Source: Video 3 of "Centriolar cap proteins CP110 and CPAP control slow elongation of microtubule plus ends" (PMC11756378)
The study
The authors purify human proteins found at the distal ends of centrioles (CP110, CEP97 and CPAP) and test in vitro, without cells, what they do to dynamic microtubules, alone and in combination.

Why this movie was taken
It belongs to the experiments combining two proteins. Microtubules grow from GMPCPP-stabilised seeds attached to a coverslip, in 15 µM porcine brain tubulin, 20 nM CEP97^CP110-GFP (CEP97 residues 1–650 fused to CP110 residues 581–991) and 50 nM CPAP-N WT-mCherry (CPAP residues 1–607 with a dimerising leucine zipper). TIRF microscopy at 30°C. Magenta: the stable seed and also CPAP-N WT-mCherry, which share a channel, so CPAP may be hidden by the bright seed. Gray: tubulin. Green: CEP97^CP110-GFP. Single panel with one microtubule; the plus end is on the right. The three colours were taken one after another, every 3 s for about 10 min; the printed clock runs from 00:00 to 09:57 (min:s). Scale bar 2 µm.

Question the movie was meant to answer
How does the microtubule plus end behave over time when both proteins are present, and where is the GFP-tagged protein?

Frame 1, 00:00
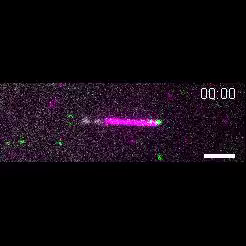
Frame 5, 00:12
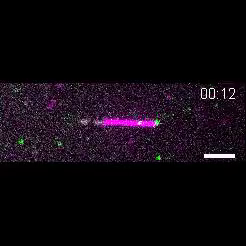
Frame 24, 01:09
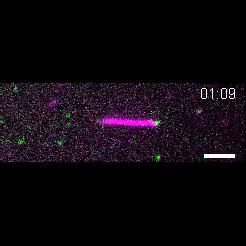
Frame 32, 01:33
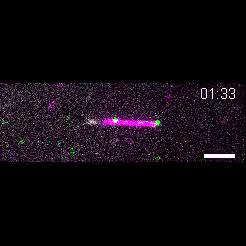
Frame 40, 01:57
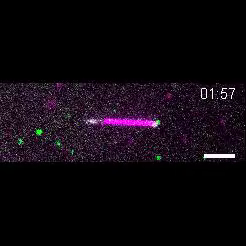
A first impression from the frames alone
The capped plus end grows very slowly and processively, without a catastrophe. In the frames, CEP97^CP110-GFP stays outermost while its position moves about 0.55 µm away from a stationary seed in ten minutes. Tubulin signal fills in behind it. No collapse is seen, while the minus end of the same microtubule collapses four times. A free plus end growing at this rate would be expected to lose its GTP cap, so very slow growth with no catastrophe suggests the tip structure itself is protected. It is inferred, not shown, that CPAP-N turns a block by CEP97-CP110 into slow addition. This is a candidate for how centrioles elongate slowly.

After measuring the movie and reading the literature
Capped microtubule end creeps forward without collapsing
One microtubule end carrying a centriole cap protein creeps outward about half a micrometre in ten minutes without collapsing while its opposite end collapses four times, which is the result the source paper already reports, plots and explains.

What cannot be tested here comes first. The movie shows one microtubule; CPAP at its end is hidden by the seed, and no other movie contains both proteins. Cause and mechanism rest on the paper.

What is seen: in 1 of 1 plus end the cap moves outward 0.51-0.54 µm in ten minutes and the edge of the tubulin-like signal 0.49-0.53 µm, while the seed's far edge ends -2 nm from its start and coverslip spots drift the opposite way. The red-channel edge moves less, 0.22-0.46 µm depending on threshold. The plus end does not collapse; the minus end does so four times. The published tubulin kymograph of this microtubule, without green, shows the late extension too.

Two corrections. The bright white block is nearly stationary over the seed end; the real fill-in is a weak shoulder behind the cap. The advance is uneven, almost still at first and again between about six and eight and a half minutes. Apparent jumps are not claimed as steps, because the movie is compressed and the published kymograph shows the second as a gradual tilt.

Without CPAP, in Video 1, 1 of 1 capped end stays still relative to four fixed spots, -2.8 ± 5.1 nm/min, but that assay contains EB3 and a flow-in. The matched data in the paper give 0.05-0.1 µm/min with both proteins, against a block or normal growth with CEP97^CP110 alone and 0.5-1.0 µm/min with CPAP-N alone.

Some published evidence limits the mechanism. Capped ends with the CPAP mutant that cannot bind CP110 grow about as fast as with wild type, and many capped ends sit at zero in every condition. The mutant clearly lowers how long the cap is present, but the rate itself may not need direct binding. Ends blocked before CPAP was added stayed blocked. Lack of catastrophe is weak evidence of a protected tip: at the CPAP-alone rate none would be expected in ten minutes about two times in three (inference).

None of this is new. Video 3 is the top of Fig. 6D; slow processive growth is in the abstract, figure heading and video legend, and the Discussion makes the GTP-cap argument. A sister paper shows the same principle for ciliary tips. Observation confirmed, mechanism partly supported, already published in its source.

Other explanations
1) Drift or seed sliding: seed net -2 nm, spots move the other way; <2%. 2) GFP diffusing or misregistered without growth: tubulin edge advances by a similar amount and the published tubulin panel without green extends; green-magenta overlap remains a caveat in the movie; ~4%. 3) CPAP-N alone gives the slow growth: it grows at 0.5-1.0 µm/min, about 10-20 times faster; but Fig. 6H shows some slow events scored as cap-absent with CPAP-N, and CPAP alone can account for much of the missing catastrophe; ~5% for the slow rate. 4) CEP97^CP110 alone creeps: Video 1 cap -2.8 ± 5.1 nm/min, but a few non-zero capped events exist without CPAP; ~5%. 5) CPAP helps without binding CP110, each acting separately on the end: compatible with the mutant's capped rates; ~35-45% as regards the rate, not excluded.

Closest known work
Nearest: PMC11756378 (opened), the source: same microtubule, same claim, same explanation; nothing in the finding is left as new. Next: PMC12170345 (opened, passages): ciliary tip proteins CEP104, CSPP1, TOGARAM1, ARMC9 and CCDC66 give very slow processive plus-end growth without catastrophes; same principle, different proteins. Sharma et al. 2016: not opened, known only through the source's citation: CPAP alone slows growth fourfold and suppresses catastrophes. PMC4912634: abstract opening only, CPAP-tubulin binding.

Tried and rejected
Sigmoid fit of the seed edge failed; threshold crossings used instead. First Video 1 drift correction gave -22 ± 11 nm/min because it included compression-damaged frames just after flow-in; repeated on frames 141-200 with 4 spots, -2.8 ± 5.1. G-(R+B)/2 rejected for counting molecules (saturation, colour subsampling). CPAP could not be separated from seed blur at the tip. Discrete steps not claimed. My earlier statement that the mutant 'largely loses this state' was too strong: it loses cap occupancy, but its capped ends still grow slowly.

